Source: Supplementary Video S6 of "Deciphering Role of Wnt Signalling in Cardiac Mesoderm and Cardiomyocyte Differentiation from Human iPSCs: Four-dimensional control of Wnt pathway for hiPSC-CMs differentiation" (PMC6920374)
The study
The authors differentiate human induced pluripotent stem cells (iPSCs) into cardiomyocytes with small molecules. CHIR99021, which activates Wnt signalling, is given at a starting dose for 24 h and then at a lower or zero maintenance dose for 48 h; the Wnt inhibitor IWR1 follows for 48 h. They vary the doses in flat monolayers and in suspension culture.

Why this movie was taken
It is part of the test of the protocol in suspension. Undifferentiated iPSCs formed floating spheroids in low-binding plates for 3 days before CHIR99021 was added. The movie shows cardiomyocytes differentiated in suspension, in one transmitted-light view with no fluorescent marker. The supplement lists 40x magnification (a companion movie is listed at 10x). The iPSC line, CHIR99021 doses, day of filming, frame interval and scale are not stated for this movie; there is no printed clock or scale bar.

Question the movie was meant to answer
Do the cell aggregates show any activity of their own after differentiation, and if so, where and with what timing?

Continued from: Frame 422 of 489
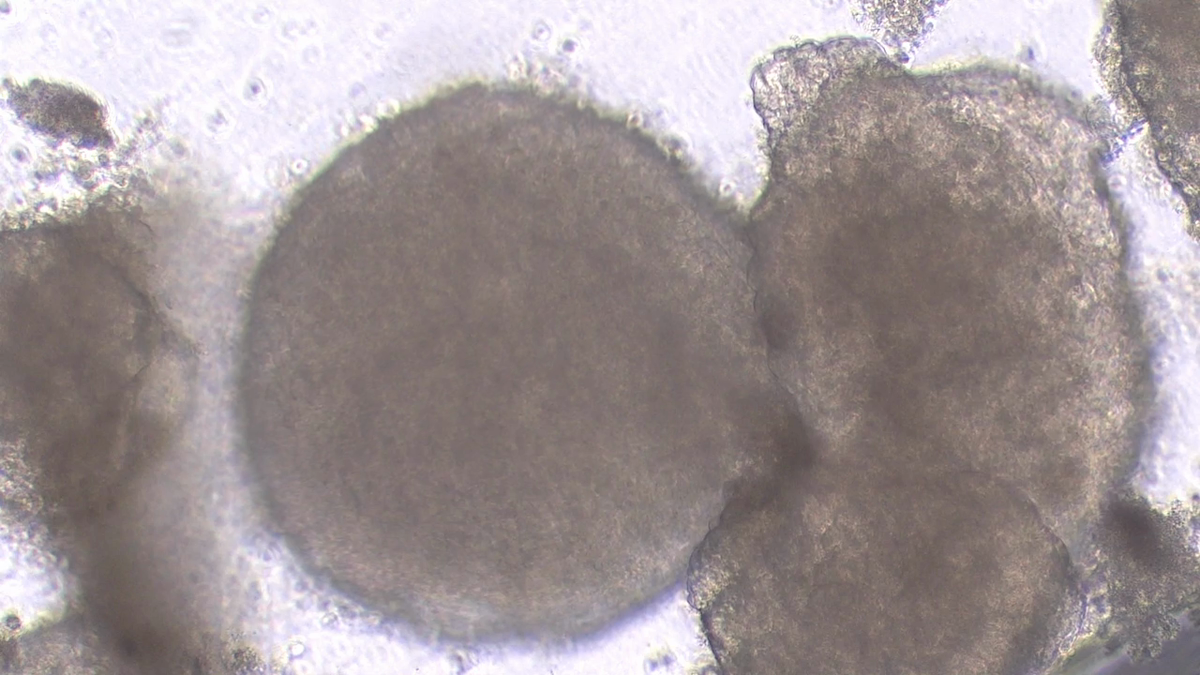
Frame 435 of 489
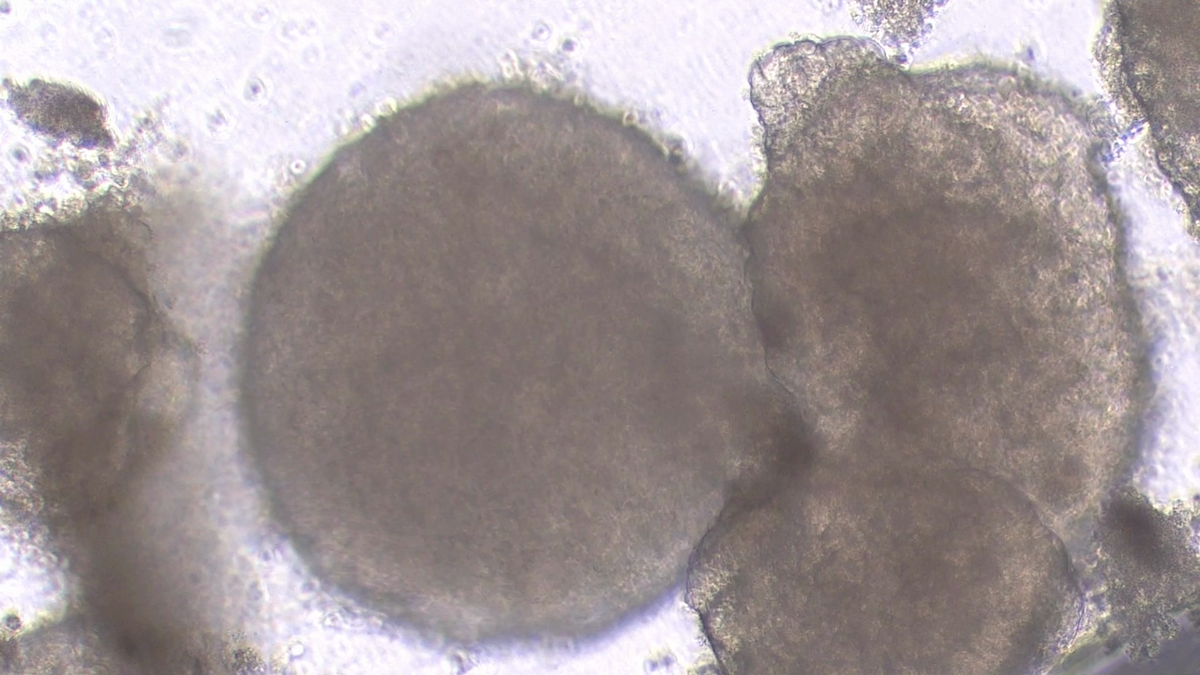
The lobed partner relaxes again, probably because its cardiomyocytes clear calcium and their cross-bridges detach together. Its bud and upper margin spring up between about frames 422 and 426, pause, and settle nearly to rest by 435. This release comes about 101 frames after the last. The active state again lasted roughly 30 frames, so its duration is as repeatable as the rhythm, as expected if each action potential triggers a similar calcium transient.

The round spheroid goes on bulging until about frame 427, then its free flank comes about half-way back and its crown rises by 435. Its release thus trails the partner's, much as its onset does. That fits a later beat of its own cells, with elastic recoil through the contact as a possible addition. If the spheroid behaves as before, its flank should keep drawing in for about ten frames. The aggregate across the gap finishes recovering in the same interval and is at rest by its end.

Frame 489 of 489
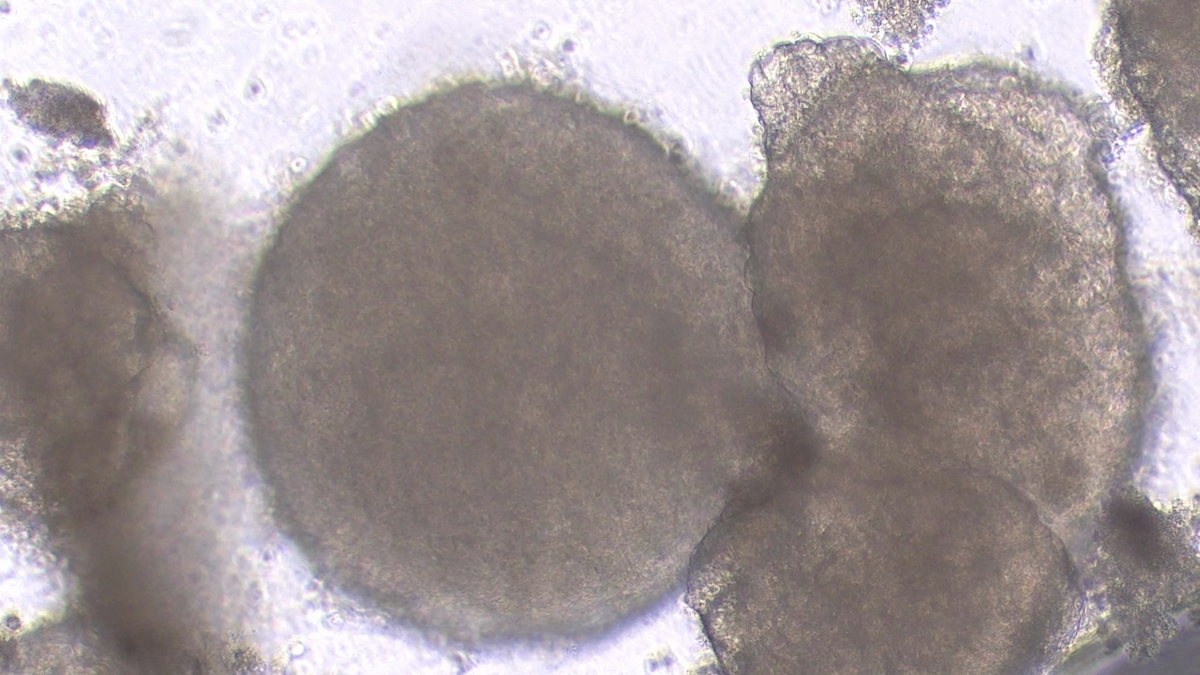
The round spheroid finishes its return and the touching pair rests to the end of the movie, a fifth pass through the long quiet state in which their cardiomyocytes are probably relaxed. The spheroid's free flank draws in most of the remaining way by about frame 442, then settles slowly. The absence of a new stroke fits the pair's rhythm, because the next would be due just after the last frame, around 500.

The rest of the culture is not quiet. The aggregate across the gap starts its seventh beat at about frame 475, again some 77 frames after the last, and is still displaced at the end. The aggregate beyond the lobed partner also moves from about frame 467, roughly 245 frames after its previous movement. The pair does not respond to either. The lobed partner and the round spheroid most likely share one spontaneous rhythm with a fixed delay, while their neighbours probably follow pacemakers of their own.

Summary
Human iPSC spheroids, steered by Wnt activation and then inhibition, probably contain cardiomyocytes that depolarise spontaneously. Calcium then enters and is released, sarcomeres shorten and gap junctions spread the excitation. None of these molecular steps is visible here, only the movement.

The lobed aggregate shortens abruptly at about frames 99, 199, 300 and 401; the movie opens during an earlier beat. Its bud and lower lobe draw together by about 2% within six frames, and the strain then shifts to its far side. It relaxes in two steps, at about 21–33, 121–133, 222–231, 320–333 and 422–435. The cycle is therefore about 100 frames, with roughly 30 active.

The touching round spheroid follows about ten frames later. Its crown sinks and its free flank bulges progressively, peaking at about 26, 126, 227, 326 and 427, then recovers. The aggregate across the gap moves on a different rhythm, starting at about 10, 87, 166, 243, 320, 398 and 475.

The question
Yes, the aggregates move repeatedly and reversibly after differentiation, while specks in the open medium stay put. They are not all in step. The touching pair shares a cycle of 100–101 frames with a fixed delay. The aggregate across the gap repeats every 77 frames or so and moves even when the pair is at rest, so its movement is not passed on from them. The aggregate beyond the lobed one moves more rarely, with onsets near 222 and 467.

Spontaneous, locally paced beating of cardiomyocytes is the best explanation. The round spheroid's own contraction is likely but not proven, because it touches its partner. The beat rate is unknown because the frame interval is not stated, and one transmitted-light view without a marker cannot prove cardiac identity.

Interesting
First, the touching pair stays locked while the aggregate across the gap slides through every phase against it. Contact probably allows coupling and a fluid gap does not. I am fairly sure of the two rhythms, but not of how the pair is coupled; both electrical contact and mechanical pull can synchronise cardiac spheroids in other work [PMC8313529]. Calcium imaging before and after separating the pair, or blocking gap junctions, would test it.

Second, the round spheroid loses height and gains width, its flank moving about 1.4% of its width, and it keeps bulging while its partner begins to relax. This favours delayed contraction of its own cells over a simple push. My confidence is moderate, because the partner keeps moving during the delay and a single view cannot exclude some roll. Blebbistatin with voltage imaging would separate excitation from force.

Third, the aggregate beyond the lobed one may have a third, very slow rhythm, with onsets about 245 frames apart. My confidence is low, since few events are seen and a bridge of loose cells lets its neighbour tug it. A longer recording after isolating it would decide.

